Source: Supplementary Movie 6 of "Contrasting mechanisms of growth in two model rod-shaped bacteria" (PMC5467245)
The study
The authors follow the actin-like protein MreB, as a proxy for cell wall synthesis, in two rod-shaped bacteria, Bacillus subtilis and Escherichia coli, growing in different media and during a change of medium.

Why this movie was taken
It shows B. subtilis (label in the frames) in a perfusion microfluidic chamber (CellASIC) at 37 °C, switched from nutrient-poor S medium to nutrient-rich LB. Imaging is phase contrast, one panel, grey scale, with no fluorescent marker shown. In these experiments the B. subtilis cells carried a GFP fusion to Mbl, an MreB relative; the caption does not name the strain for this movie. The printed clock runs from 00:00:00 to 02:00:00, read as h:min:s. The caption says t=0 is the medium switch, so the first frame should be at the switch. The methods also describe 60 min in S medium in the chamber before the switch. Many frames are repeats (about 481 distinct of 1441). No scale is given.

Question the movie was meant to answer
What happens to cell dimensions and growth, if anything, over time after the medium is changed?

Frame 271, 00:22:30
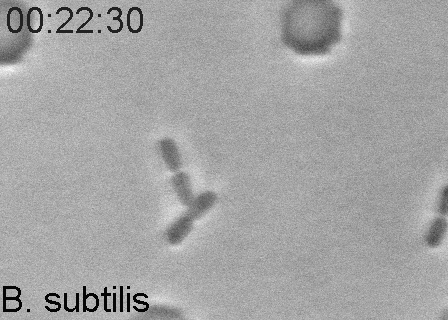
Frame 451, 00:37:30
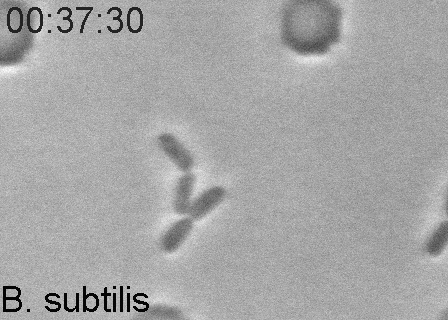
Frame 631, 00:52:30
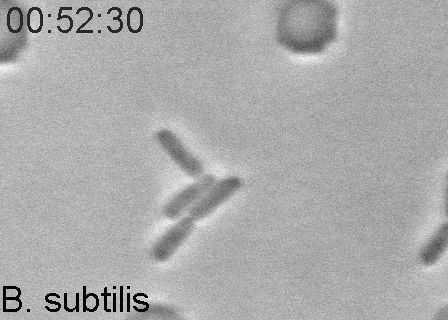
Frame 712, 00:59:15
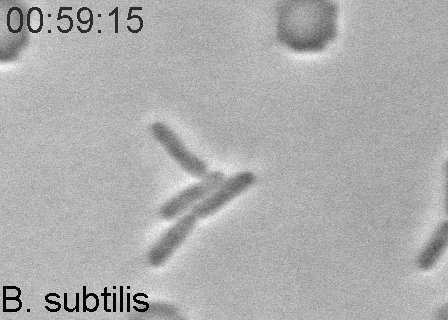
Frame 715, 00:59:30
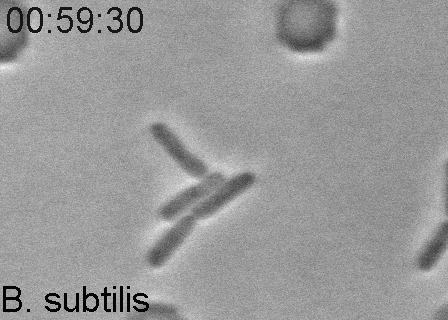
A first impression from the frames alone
Visible cell separation becomes more synchronous between the two lineages instead of merely staying in step. The frames show the lower rod's waist and gap following the upper rod's by roughly 6-10 min in the first round. In the next round the upper lineage folds or splits at about 01:12-01:18, and the lower sisters at about 01:26-01:35. In the third round sites in both lineages open within a few minutes of one another (about 01:50-01:56). The upper lineage takes about 33-35 min between its last two visible separations. The lower lineage takes clearly less, roughly 20-25 min from corner or notch to the next split. Notes 18 and the summary explained the near-synchrony as inherited timing, but inherited timing should keep the offset, not shrink it. Inference: late-dividing rods may have built several septa before any split, or the splitting step may be catching up with a common growth state. Few cells and hidden septa limit this.

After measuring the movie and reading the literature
Do two bacterial families fall into step? Unproven
In one film of Bacillus subtilis after a move to rich medium, one family of cells splits about ten minutes before the other in two rounds, and the lag looks smaller in the third, but the size of that change depends on how a split is scored and at least two of eight cells had not split when the film ended.

The claim is that two families of B. subtilis, out of step at first, split more nearly together after the change to rich medium. The tests it needs cannot be run here: there is one founder pair, no septum marker and no steady rich-medium control. What can be measured depends on how a split is scored.

The early lag is seen. The upper rod pinches 7-10 minutes before the lower in round one (1 of 1 pair). In round two the upper rods split at about 76 and 77-80 minutes and the lower at about 86 and 92. The lag is 10.5-12.5 minutes in four of five scoring settings and 6.5 in the strictest. It did not shrink from round one to round two. No single sign times all four rods: one upper rod splits straight with no bend, and the lower rods bend before a gap shows.

In round three at most six of eight cells have split by the end. My first reading gave a lag of 4.9 minutes (p = 0.17). Five stated settings give -2.8 to 3.9 minutes (p = 0.43-0.71), with two to five cells unsplit. The lag therefore falls in every setting, but the missing late splits pull it toward zero. The near-coincidence at 1:50-1:56 holds for some sites only. The notch at 1:31-1:35 is an old cell end sliding past its neighbour.

If some narrowing is real, ordinary size control can supply it. Both lower rods were longer when they split, about 148-152 pixels against 105-120, so their daughters start larger and may divide sooner. Simulations stopped at the film's end give lags near 3 minutes for a fixed-size rule, 5-6.5 for a fixed-added-length rule and 7-10 for an independent timer. Against this, the added-length rule known for this species gives 3.1 minutes or less in only 3-23% of runs, and the fixed-size runs leave fewer unsplit lower cells than the film shows. A noisy timer is not excluded. Cause is untested.

Hidden septa are plausible, since rods split at two to three times their earlier length and septum closure and separation are distinct in this species (PMC6813450). Phase contrast cannot show them.

The one E. coli pair keeps its lag, about 8 then 10 minutes by eye. The source paper's Fig. 4 and Supplementary Fig. 13 show patches, size and growth up to 60 minutes and no division timing.

Verdict: early lags confirmed in one pair, growing synchrony not established, mechanism untested, and ordinary explanations suffice.

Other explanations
(a) Several septa made before wall splitting: about 35% that it contributes, not exclusive. For: rods split at 105-152 px against about 50 px in round 1; septation and separation are distinct in B. subtilis (PMC6813450). Against or missing: no septum marker; pale lines in the kymograph may be nucleoid contrast.
(b) Splitting step catching up with a shared growth state: about 10%. For: lag falls in round 3 in 5 of 5 settings. Against: two lower cells still unsplit at 194-204 px. No direct test is possible here.
(c) Independent inherited timer with noise: about 20%. A noisy one reaches <=4.9 min in 30% of capped runs.
(d) Scoring artefact as the whole effect: about 25%. Bend and gap times differ by 12 min in U1 and about 30 min in U2, more than the lag claimed to change.
The shares overlap.

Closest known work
Nearest opened: PMC6813450 (passages): B. subtilis pedigrees with a membrane marker, adder-like growth; phase contrast detects separation and not septum closure, the two are temporally separated, separation time is variable. Same species and same limit; steady growth, no lag between cousin lineages in the passages read. PMC6918070 (passages): B. subtilis through shifts between minimal and rich medium, adder; used lytF induction because chaining obscures division. Same kind of shift; no cousin lag in the passages read. PMC8594374 and PMC10163005 found, not opened. Left as new: only an unproven fall in lag between one founder pair in one movie.

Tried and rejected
Narrow site windows in a check missed round-3 bends; redone per cell. A single sign for all rods fails. L2b and U2b paths jump to neighbours late, and the L2 cells overlap the printed label at about 84-100 min, so round-3 scoring of L2 starts at 100. The uncapped toy model of a check was replaced by the capped one of a check. My first statement that the lower cells remain at least 5 min later was too firm and is withdrawn. The edge family leaves the frame. Micrometres not given: scale unknown.

